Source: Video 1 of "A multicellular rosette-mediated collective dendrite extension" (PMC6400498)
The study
The authors use 3D time-lapse imaging of living C. elegans embryos, with mutants and RNAi, to study how the dendrites of the amphid form in relation to surrounding tissues. The amphids are a left-right pair of sensory organs, each with 12 sensory neurons and two glial cells (sheath and socket).

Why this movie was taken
It is part of the basic description of amphid dendrite development in a wild-type embryo. Magenta is cnd-1p::PH::mCherry, which labels sensory neurons; green is PAR-6::GFP, a polarity protein used here to label dendrite tips. Green signal elsewhere is not identified in the caption. Single panel, spinning disk confocal, anterior to the left. The arrow tracks one amphid dendrite tip; the vertical dashed lines stay fixed and mark the initial position of the amphid neuron cell bodies at 0 min. The printed clock runs from 0 to 60 min; the frame interval is not stated. Scale bar 10 µm.

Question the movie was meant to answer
Where are the amphid dendrite tip and the neuron cell bodies over time, relative to their starting positions?

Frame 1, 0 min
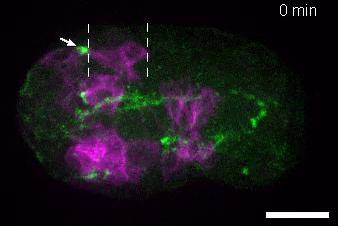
The amphid is a sensory organ whose 12 neurons must each end up with a dendrite running forward to the nose, where the endings are bundled with the sheath and socket glia. A dendrite can lengthen by pushing its tip forward, by having its tip towed by neighbouring tissue, or by holding its tip fixed while the cell body moves away. Earlier work on these same amphid dendrites favoured anchored tips with migrating cell bodies, called retrograde extension (reviewed in PMC7900421). Following tip and cell bodies against fixed starting lines tests which end moves here.

At 0 min the neurons have little or no dendrite. The cnd-1p membrane marker outlines a cluster about 9 µm long, which tapers forward to one compact PAR-6 spot at its anterior edge, about 10 µm behind the front of the embryo. PAR-6 normally marks apical domains, so these neurons are already polarized, and the single spot suggests that several tips are gathered together, although individual tips cannot be resolved.

cnd-1p also labels other cell groups farther back and across the embryo. The PAR-6 line along the midline is probably the apical surface of the developing pharynx and gut; its thin front strand runs up to a small group of PAR-6 spots level with the amphid tip. The embryo is still short, about 45 µm, with a shallow indentation, consistent with the start of body elongation.

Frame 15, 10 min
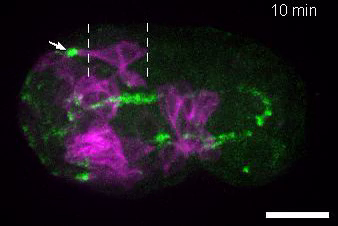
The amphid neurons have begun to make a dendrite, and the front end is what moves. The PAR-6-marked tip advances only about 0.5 µm in the first 5 min and about 1.3 µm in the next, while the back of the neuron cluster stays at its starting line. A thin cnd-1p-labelled neck now joins tip and cell bodies across the front line, so the neurons are stretching rather than migrating forward as a group. Over this interval, that argues against a fixed tip with retreating cell bodies.

The PAR-6 spot stays single but becomes fuller, roughly doubling in area and total signal between 5 and 10 min. More PAR-6 is probably collecting at the grouped tips as they set off, though a shift in focus could add to it. One growing spot is consistent with several tips advancing as a unit. Crawling and towing remain possible: a faint PAR-6 line runs ahead of the tip, perhaps belonging to neighbouring tissue, but this frame cannot show what supplies the force.

Along the midline, PAR-6 tightens from a loose mesh into a narrow band, probably as apical surfaces of the digestive tract align, although a focus shift could contribute.

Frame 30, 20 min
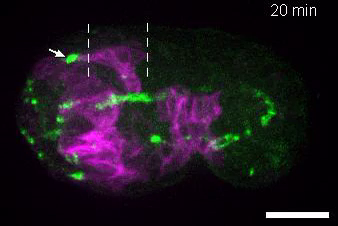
Dendrite extension pauses in this interval. The PAR-6-marked tip keeps almost the same lead over the front line, about 2.6 µm, and the back of the neuron cluster still meets its starting line, so neither end contributes net lengthening. Growth is therefore not steady, but the neurons keep the length already gained, and the thin neck stays joined to a single PAR-6 spot, now drawn out to about 2 µm.

Tip and cell bodies both shift about 1 µm toward the midline. A shared sideways shift suggests that the surrounding head tissue is moving or the embryo is turning slightly, rather than the tip steering alone. The cluster's crossed outline becomes a bent column reaching toward the midline, probably as cell bodies repack, though cells entering the focal plane would look similar.

The pause is not shared by the whole head. The PAR-6 spots just ahead of the midline line advance about 1.7 µm, mostly in the first 5 min, and pull away from that line, roughly doubling the gap to more than 4 µm. Their cells, probably other sensory endings or front digestive-tract cells, are thus already moving toward the nose while the amphid tip waits. Farther forward, diffuse PAR-6 resolves into discrete spots, possibly endings gathering their apical domains; their identity is not established here. The body indentation deepens, consistent with early elongation.

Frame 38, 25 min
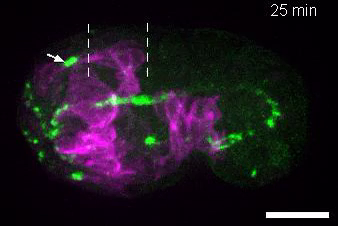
The amphid dendrite remains in its slow phase. The PAR-6-marked tip gains only about 0.3 µm on the front line, close to the limit of what can be measured here, and drifts about 0.5 µm farther toward the midline. The back of the neuron cluster still lies near its starting line, so the cell bodies are neither retreating to stretch the dendrite nor following the tip. The cnd-1p-labelled neck between them stays thin and unbroken, and the tips still share one PAR-6 spot, so their grouping holds while extension is nearly stalled. Crawling and towing both remain possible.

Ahead of the midline PAR-6 line, separate spots shift forward by up to about 1 µm and draw into a curved row. Neighbouring cells are probably lining up their apical domains, perhaps at the front of the pharynx, although their identity is unknown. Head tissue is therefore still rearranging, but the amphid tip does not yet advance by a comparable amount.

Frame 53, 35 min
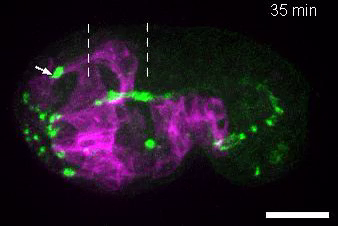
The amphid dendrite leaves its slow phase and extends again from the tip. The PAR-6-marked tip advances about 1 µm in each 5 min, reaching nearly 5 µm ahead of the front line, and moves almost as far toward the midline, so its path slants along the narrowing head. The back of the neuron cluster edges about 1 µm forward. The cell bodies thus move in the direction opposite to retrograde migration. The front edge of the head also pushes forward by several tenths of a micrometre, so the cell bodies may be shifting with the head, or being pulled by the tip; either way the neurons lengthen because the tip outpaces them.

A PAR-6 spot on the opposite side of the head moves forward by nearly 1.5 µm and slightly inward. The upper end of the row ahead of the midline tissue, on the amphid's side, also advances by at least 1 µm while the rest of the row holds its place, so the row gathers into a tight group. Several head structures are therefore converging on the nose together. Towing by skin cells spreading forward over the head would fit the amphid tip, but those cells are not identified here, and active crawling remains possible. The tips stay in one compact spot, so their grouping survives faster movement.

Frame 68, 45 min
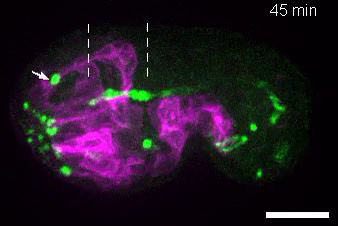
The amphid dendrite keeps extending from its tip, but more slowly and mostly sideways. The PAR-6-marked tip gains only about 0.5 µm on the front line, reaching just over 5 µm, while moving about 1 µm toward the midline, with most of this in the first 5 min. The back of the neuron cluster holds its position, so the cell bodies neither retreat nor follow, and the slight lengthening again comes from the tip. The dendrite stays thin and continuous, ending in one rounder PAR-6 spot, so its tips remain grouped as their path bends inward.

The spot on the opposite side of the head shifts about 0.5 µm forward and inward, which still fits head-surface structures converging on the nose, but does not separate towing from crawling. Other cnd-1p-labelled cells nearer the midline now taper into narrow processes ending at front PAR-6 spots; these are probably dendrites of other sensory organs, though a focus change could help reveal them. The body indentation deepens by nearly 2 µm as elongation continues.

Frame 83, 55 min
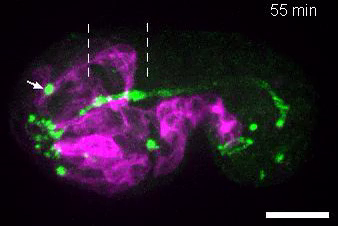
The amphid dendrite speeds up again, still lengthening from its tip and bending toward the nose. The PAR-6-marked tip gains about 1 µm on the front line, reaching just over 6 µm, and moves about 1.6 µm toward the midline. The back of the neuron cluster stays within 2 µm of its starting line. The outer edge of the cell bodies sinks by no more than about 0.6 µm, so moving surrounding tissue may account for some of the tip's sideways motion, but not its forward gain.

The spot on the opposite side of the head also advances, by nearly 1 µm, while the foremost nose spots draw together and shift about 1 µm backward. The whole head is therefore not simply sliding forward: the amphid moves toward nose structures that are themselves sinking in. In other embryos, constricting apical surfaces fold the front of the head inward to make the mouth, while the amphid endings are carried by the edge of the advancing skin (PMC7900421). The opposed movements here fit two such processes, but skin is not labelled, and crawling would look the same.

The front of the midline PAR-6 line extends about 2 µm toward the nose spots, probably as the digestive tract's apical surface lengthens to meet the future mouth, though a focus shift could contribute.

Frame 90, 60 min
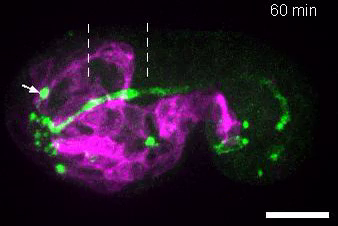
The amphid dendrite keeps lengthening from its tip. The PAR-6-marked tip advances about 0.7 µm, reaching 7 µm ahead of the front line, and moves about 0.6 µm inward, narrowing its gap to the nearest nose spot from roughly 5 to 4 µm. The back of the neuron cluster edges forward slightly and now lies about 2 µm ahead of its starting line. Over the hour, the cell bodies never retreat, so tip advance accounts for the elongation. The opposite lateral spot moves little this time, and the source of force remains unresolved.

The midline PAR-6 line now reaches the nose spots, closing a gap of about 5 µm. In other studies, pharyngeal cells reorient and arcade cells become epithelial to link the pharynx to the epidermis. Here, PAR-6 probably gathers in place along that link rather than one end sliding forward, though a focus shift could have revealed an existing line.

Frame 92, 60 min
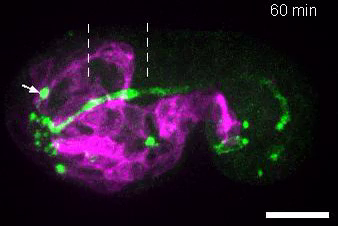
The amphid does not change here: the clock still reads 60 min and every PAR-6 spot and cnd-1p-labelled outline is in the same place, so this is a repeat of the last time point and not a pause in growth.

The final state gives the balance of the hour. The PAR-6-marked tip started almost 1 µm ahead of the front line and ends 7 µm ahead, an advance of about 6 µm, while the back of the cell bodies has moved about 2 µm the same way. Roughly 4 µm of the advance is therefore real stretching along the body axis, or about 5.5 µm measured along the slanting line from rear to tip. The remainder could be shared head movement, since the front edge of the head also pushed forward by 1 to 2 µm. Retrograde migration from a fixed tip cannot explain this early phase, though it could still act later. The dendrite is also unfinished, with its grouped tips about 4 µm short of the nearest nose spot. Deciding between crawling and towing would require labelling the surrounding skin, or disrupting it and seeing whether the tip stalls.

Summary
Amphid neurons must send a dendrite from each cell body to the nose. At 0 min they form a polarized cluster, its tips gathered at one PAR-6 spot with little dendrite behind it. A cnd-1p-labelled neck appears by 10 min as the spot grows fuller. Extension nearly stalls from 10 to 25 min, resumes by 35 min, slows and turns inward to 45 min, then speeds up to 60 min. The tip's lead over the front line grows from about 1 to 7 µm, a forward advance of about 6 µm. It also moves about 7 µm toward the midline, along the tapering head. The cell bodies' rear edge drifts about 2 µm forward, probably with the head, leaving roughly 4 µm of stretch along the body axis and about 5.5 µm along the dendrite's slant. The single spot suggests the tips advance as a unit. Meanwhile the body bends and nose PAR-6 spots gather. The spots ahead of the midline PAR-6 line, probably pharyngeal, first pull away from it, and the line rejoins them by 60 min.

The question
The tip moves forward and inward of its starting position, while the cell bodies stay near theirs and drift slightly forward. The 0 and 20 min frames show the tip's lead rising from about 1 to 2.6 µm with the rear of the cluster near its line. By 35 min the lead is nearly 5 µm, and by 60 min it is 7 µm, with the rear about 2 µm ahead of its line. The movie clearly answers where the two ends go in this embryo: the dendrite lengthens by tip advance, not by cell bodies retreating from a fixed tip. Its force source, individual tips and later growth remain unresolved here; other work supports towing by the advancing skin, with stationary cell bodies (PMC7900421).

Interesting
1. A PAR-6 spot on the opposite side of the head advances nearly 4 µm after it becomes compact at 5 min. It may be the other amphid's tip, carried by the same tissue movement, but it moves only about 1 µm inward against 7 µm for the tracked tip and almost stops after 50 min. Moderately sure of the forward movement, unsure of identity; an oblique view could explain the difference. Test: label both amphids and the skin in 3D, then ablate or block skin on one side.

2. Spots ahead of the midline line advance nearly 5 µm by 35 min and then stop, while the amphid tip stalls early and keeps moving late. The nose spots as a whole contract from a spread of about 12 µm at 20 min to 6 µm at 60 min. Other head endings are reported to reach the mouth by apical constriction, with the amphids delayed and towed separately (PMC7900421). Fairly sure of the timing difference, less sure that each spot keeps its identity between time points. Test: track spots in full volumes with organ-specific markers, with and without skin enclosure.

3. The midline PAR-6 line almost touches those spots at 0 min. The gap opens to more than 6 µm by 35 min, mainly as the spots move forward, and its last 5 µm is spanned between 55 and 60 min, far faster than the amphid tip moves. Arcade cells may polarize in place to link pharynx and mouth. Uncertain, because a focus shift could mimic this. Test: photobleach the line's front, and image arcade-cell markers at shorter intervals.

